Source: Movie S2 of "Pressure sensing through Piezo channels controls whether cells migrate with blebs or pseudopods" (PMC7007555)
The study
The authors use a "cell squasher", a plunger pressing on an agarose overlay, to apply defined uniaxial loads to Dictyostelium amoebae crawling on glass beneath it, and examine how the cells move.

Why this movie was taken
It is part of the basic description of cell movement under different loads. It appears to show an aggregation-competent wild-type (Ax2) cell under soft 0.5% agarose with a load applied; the file has no caption, so the condition is inferred from file order and text, and the exact load is not known. In this set of experiments cells migrate toward cyclic AMP (gradient direction not marked) and measurements began 8 to 10 min after loading. Green is most likely ABD120-GFP, a reporter for F-actin. Single panel, one cell in the first and last frames. The printed clock runs from 00:00:00 to 00:03:18 (apparently h:min:s), about 2 s per frame. Scale bar 15 µm.

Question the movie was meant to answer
What kinds of projections does the cell make under this condition, where does F-actin lie in them, and how do the cell's shape and position change over time?

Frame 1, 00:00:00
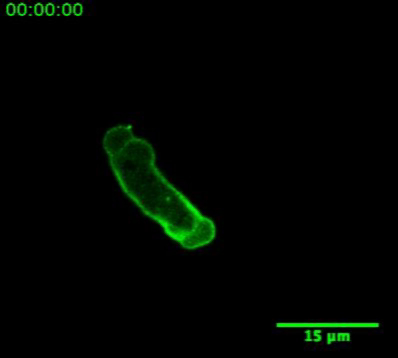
A Dictyostelium amoeba moves by coupling a contractile cortex, an F-actin and myosin-II mesh tethered to the plasma membrane, to protrusion at its front. It can advance in two ways: pseudopods, where actin polymerization pushes the membrane out, or blebs, where myosin-driven pressure tears membrane from cortex and cytoplasm inflates it within about a second. In other work, a bleb starts nearly bare of F-actin, then builds a new cortex while the old one persists briefly as an "F-actin scar" across its base. The experiment asks how squeezing the cell under agarose shifts this balance.

This cell, probably already loaded for several minutes, is elongated and polarized in shape, about 24 µm by 6 µm. The F-actin reporter, probably ABD120-GFP, marks a continuous cortex, densest along the flanks toward the lower end. Both ends carry smooth, round lobes. At the upper end, a thin F-actin arc separates one lobe from the cell body, as expected of a scar beneath a bleb that has already rebuilt a faint cortex. The lower lobe also has an internal arc but a stronger rim, so it may be an older bleb or a folded, contracting rear. No lobe is filled with the dense F-actin expected of a pseudopod. One still frame cannot establish which end leads; the thin cortex hints at the upper one.

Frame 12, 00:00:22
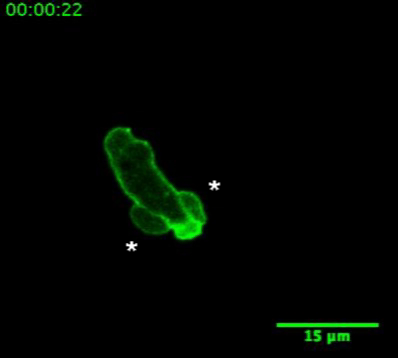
The cell is blebbing from its flanks while its lower end contracts. Between 4 and 8 s, membrane lifts off one flank near that end. By 18 s a second bleb has opened on the opposite flank, and it is about 5 µm long by 22 s. Each bleb starts with a very faint rim while the old cortex stays continuous across its base, so pressure-driven detachment fits better than actin pushing. Within about 4 s of each bleb's first appearance, the F-actin reporter outlines its membrane more clearly as a new cortex assembles.

The lower lobe meanwhile draws in by 1–2 µm and its F-actin condenses into a dense cap, which favours a contracting rear over an older bleb. Myosin II, not labelled here, probably squeezes this region and raises pressure locally, driving the membrane out nearby. At the upper end the F-actin arc has largely faded, supporting its reading as a scar being dismantled. That end has barely advanced, so these blebs have widened the cell without moving it forward.

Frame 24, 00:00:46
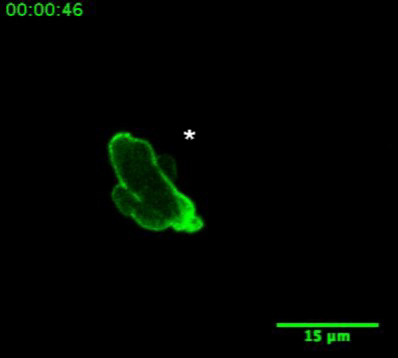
The cell keeps blebbing, first from its contracting end and then from sites along both flanks, while older blebs are either kept or withdrawn. A small bleb emerges from the dense cap by 26–30 s. By 36 s another opens beside the older bleb on one flank, and at 44 s a nearly bare one rises from the opposite flank, over still-continuous cortex.

The older flank bleb is being absorbed into the cell body: its scar fades by about 42 s, some 24 s after the bleb appeared, while its rim persists as the new cell edge. The scar of the bleb next to it has already broken to a fragment by 40 s, only a few seconds after that bleb opened, joining its base to the cytoplasm. By contrast, the bleb across from them shrinks and fills with F-actin, probably through actomyosin contraction that helps sustain pressure.

The upper end retreats by almost 1 µm as its cortex thickens, perhaps becoming harder to bleb. This weakens my earlier hint that it leads; the cell is shortening and widening rather than migrating.

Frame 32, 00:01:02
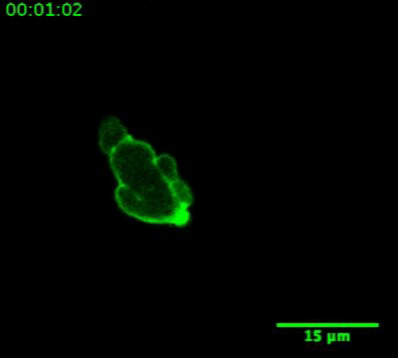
The cell now couples rear contraction to a bleb at the opposite end, its clearest sign yet of directed movement. The F-actin cap condenses, absorbs its small bleb by about 52 s and draws in roughly 1.5 µm by 62 s. Meanwhile, membrane lifts off the upper end at 56 s, and by 60 s it has inflated into a lobe about 4 µm across. Its rim is still faint at 62 s and the old cortex still spans its base, so pressure probably drives it. This revives the upper end as the likely front and counts against my suggestion that its thicker cortex would resist blebbing. The cell body itself has not yet moved up into the bleb.

Another bleb opens beside the cap by 50 s, so initiation follows no simple path along the cell. It and its older neighbour gain F-actin rims within seconds and then keep their size, suggesting that new cortex stabilizes them. On the opposite flank, the remaining scar fragment fades but is still present at 62 s, and the edge smooths as the blebs merge into the body.

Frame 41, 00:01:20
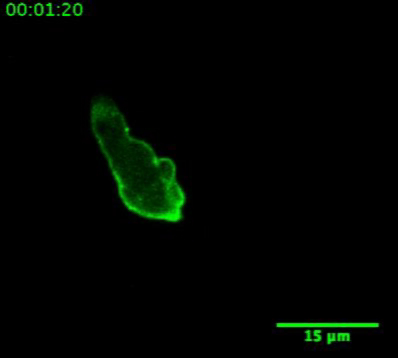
The cell turns the upper bleb into a working front, and actin polymerization probably now helps extend it. The F-actin scar across the bleb's base is intact at 64 s but almost gone by 68 s, leaving mainly a spot at the neck. It disappears within about 12 s of the bleb opening, faster than the older flank scar, and this lets the cytoplasm of body and lobe merge.

The tip advances about 2.5 µm by 72 s, pauses, then edges forward again by 80 s. That pace is slow for bleb inflation, and F-actin now fills the tip diffusely instead of only outlining it. This suggests a pseudopod growing from a bleb, although a thin tip whose upper or lower cortex lies in the focal plane could look similar.

The rear draws in only about 1 µm, so the cell lengthens. Its F-actin cap shrinks, perhaps as the contraction relaxes, while the nearest bleb flattens into the body and its neighbour persists behind a firm cortex.

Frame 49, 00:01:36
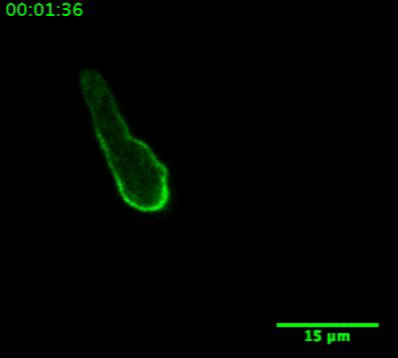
The cell now migrates toward its upper end, coupling a steadily extending front to a contracting rear. The tip advances about 4.5 µm in 16 s without a sudden jump. It does so as a dim lobe, leaving the earlier diffuse F-actin behind as a band that sharpens into an arc across its base by 88–90 s, fades by 94 s and is gone by 96 s. I therefore weaken my pseudopod reading: F-actin did not stay concentrated at the leading edge. The arc may be a bleb scar, but the slow pace also fits a thin tip squeezed under agarose, with the arc marking where the thicker body begins and vanishing as cytoplasm fills the tip.

The rear moves up about 2 µm. Its pointed corner is blunt at 84 s, pointed again at 88–90 s and rounded from 92 s. An attachment may have let go, but the whole cell dims in the blunt frames, so a focus shift could hide the corner and part of the fading arc. The cap spreads into a smooth F-actin crescent, and the flank blebs are absorbed, leaving only a small bulge. The narrowing rear probably pushes cytoplasm forward.

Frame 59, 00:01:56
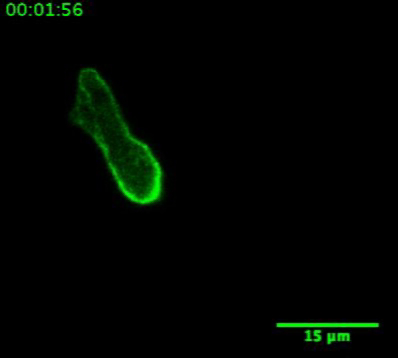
The cell's forward advance stalls, and the pressure finds a new outlet on the flank just behind the front. The tip gains less than 1 µm by 1:42, then slips back by about half a micrometre. Its F-actin gathers first as a diffuse cap while the body's signal stays level. A continuous cortical outline follows at 1:46, when the whole cell brightens in one step, so part of that is probably focus. The F-actin cap may still stiffen the tip and resist further extension.

No bleb is visible on that flank at 1:46. By 1:50 membrane has lifted off over several micrometres, with a barely detectable rim outside a continuous F-actin scar, and by 1:52 the rim is clearer as new cortex assembles. This is strong evidence for detachment by pressure. By 1:56 the scar is fainter and beaded, while the bleb's rearward end has pushed out into a dim point, perhaps a secondary bleb.

The rear moves up about 1.5 µm and its small bulge smooths out, consistent with contraction supplying pressure. The cell therefore shortens and broadens at the front rather than advancing its tip.

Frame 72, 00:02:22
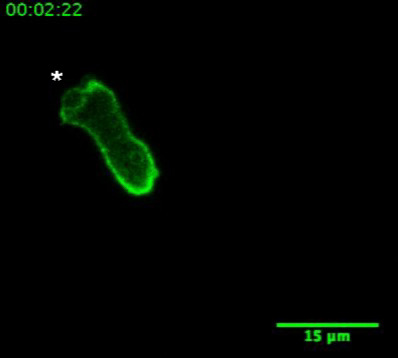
The cell is splitting its front: a small side projection persists, the old tip withdraws, and a new bleb opens in the notch between them. The dim point from the flank bleb becomes a projection by 2:00, while the rest of that bleb is absorbed into the body. The projection lengthens by under 1 µm and gathers F-actin at its tip by 2:08, so actin polymerization may extend it, although recortication of a secondary bleb could look similar.

The notch is empty at 2:14 but by 2:16 holds a faintly rimmed lobe about 3 µm across, with the old cortex intact at its base; the old tip slips back by half a micrometre in the same step. This starred bleb keeps its scar at 2:22. In other Dictyostelium work, blebs favour concave membrane beside pseudopods, where membrane tension aids detachment (PMC5532237); that probably applies here.

The old tip retreats about 1.6 µm by 2:20 as its F-actin condenses, and a faint small bleb appears beyond it at 2:22. The rear draws in about 1.7 µm, probably helping to drive cytoplasm forward. A faint F-actin ring inside it may be a vesicle.

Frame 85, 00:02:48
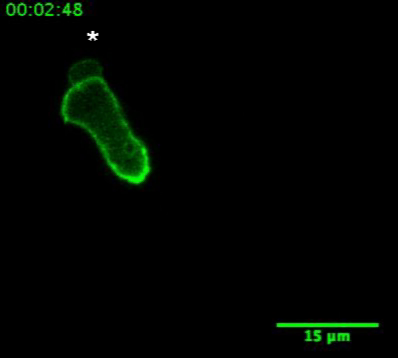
The cell consolidates two front blebs, then launches a larger one as its rear contracts. By 2:30 the bleb beyond the old tip has carried the edge about 1 µm past that tip's dense F-actin, which disperses at its base. The starred notch bleb loses its scar between 2:26 and 2:36, joining the cell body about 20 s after it opened. Their merged rim gains F-actin, and the front stalls until about 2:44.

At 2:44 a dim haze lies over the shallow notch that remains. By 2:46 a new starred bleb, nearly 5 µm wide, stands over a continuous cortex with a barely visible rim, and the edge has moved almost 2 µm by 2:48. Most of it inflated within about 2 s, strong evidence for pressure-driven detachment. It spans the notch, again consistent with concave membrane favouring blebbing. The rear draws in almost 2 µm over this period, about twice as fast after 2:40 as before, probably supplying pressure.

The side projection persists only as a corner, as the front fills in beside it. The rear ring persists around a dark centre, strengthening the vesicle interpretation.

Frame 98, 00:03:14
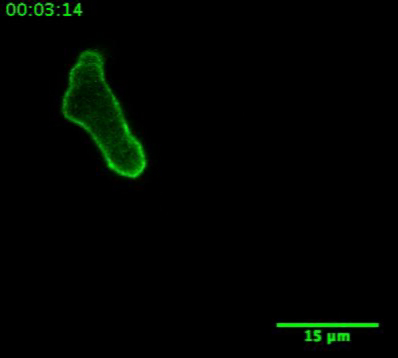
The cell now advances by stacking one bleb on another, so cortex only a few seconds old is left behind as the next scar. The starred bleb's rim strengthens by 2:52, and by 2:54 a dim bleb, roughly 2.5–3 µm wide, has lifted off its apex while that rim stays continuous beneath. It opens from convex membrane, so the concave-site preference I invoked earlier is not a requirement; young cortex may simply be weakly anchored.

The first scar thins and is gone by 3:10, about 24 s after that bleb was clearly seen, joining it to the body. The second scar still spans the base at 3:14, while its bleb widens and its rim gains F-actin. The tip gains about 1.2 µm, nearly all by 3:00, then stalls as the cortex rebuilds.

The rear draws in a little over 1 µm, mostly by 3:00, as its dense cap thins into an even cortex, suggesting that contraction is easing. The side corner rounds off, and the vesicle-like ring disappears, perhaps by leaving focus.

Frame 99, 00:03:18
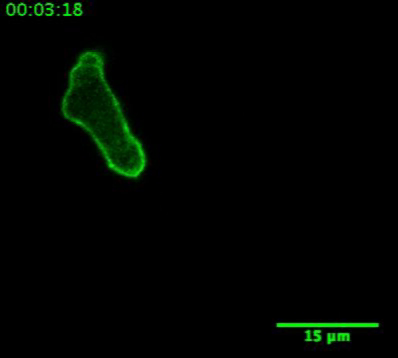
The cell pauses with its newest bleb enclosed by cortex but not yet joined to the body. The bleb's rim is now a clear F-actin outline, and the scar across its base remains continuous about 24 s after the bleb was first seen, slightly sharper against a darker lumen, though a small focus change could do that. Scar lifetime therefore varies widely here, from about 12 s to more than 24 s. The tip holds its position and the rear hardly moves, consistent with a stiffened front and weak contraction.

Over the whole movie, most projections this cell makes are blebs: F-actin lies in the cortex, in scars and in a rear cap that comes and goes. The longest advance, about 8 µm from 1:02 to 1:36, was instead a slow extension whose tip was briefly filled with F-actin, so an actin-driven contribution remains likely there. The cell ends about 21 µm long, shorter and broader toward the front than at the start. Without an unloaded cell for comparison, the movie cannot show that load causes this mode.

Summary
This Dictyostelium amoeba moves by coupling a contractile actomyosin cortex to projections that cytoplasm can fill. Pressure lifts membrane off cortex to form a bleb; F-actin then rebuilds beneath the bleb membrane while the old cortex, left as a scar, usually disassembles and joins the bleb to the body. Myosin II and pressure are inferred, not imaged.

From about 0:04 to 0:52, blebs open along both flanks and by the rear cap, so the cell widens with little advance. At 0:56 a bleb opens at the opposite end, and the F-actin-dense rear contracts. The front then extends steadily, carrying the tip about 8 µm from 1:02 to 1:36. The rear corner rounds at about 1:32, during a focus shift that blurs the exact moment. Advance then stalls. Blebs on the side and front follow at 1:50, 2:16, 2:22, 2:46 and 2:54, the last growing from the previous one. By 3:18 the cell body has moved roughly 13 µm, near 4 µm/min.

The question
The movie answers partly. Most identifiable projections are blebs: faintly rimmed and dimmer than the body when new, over continuous old cortex (1:00, 2:46), then outlined by F-actin (3:18). F-actin otherwise lines the cell and gathers in a changing rear cap. The cell goes from elongated (0:00) to broad and blebbing (1:02), slender with a narrow front (1:36), then shorter and broader at the front (3:18).

The largest tip advance, up to 1:36, was not clearly blebbing. From about 1:04 to 1:20 its tip held 1.5–2 times the F-actin of the cytoplasm behind it, but the tip was dim again while it advanced to 1:34, so a pseudopod contribution is likely early and uncertain later. The side projection near 2:08 is also ambiguous. Another movie of this study, condition not stated, shows a cell with a persistently F-actin-rich front and no evident blebs. One cell without a known unloaded control cannot show load dependence.

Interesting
Bleb sites shift from the flanks near the rear to the leading part of the cell around 0:56–1:50, as the rear gathers and then spreads its F-actin cap. Strengthening front–rear polarity or release of a rear attachment could explain this. I am confident of the shift, but not its cause. Imaging myosin II with adhesion sites, then inhibiting myosin, would help.

A bleb opens at 2:54 from the convex rim of one about 8 s old. Young cortex may be weakly tethered, so notches, favoured in other work (PMC5532237), are not required. The event is clear, though single. Imaging membrane with a membrane–cortex linker such as talin, and perturbing that linker, would test this.

Scars last from about 12 s to more than 24 s, and a fragment of one that broke early lingers for at least 26 s after its bleb opened, so joining of bleb and body varies in timing. Differences in actin disassembly or tension could be responsible, although focus limits the timing. Measuring many scars in three dimensions, with cofilin or myosin II labelled, could separate these explanations.

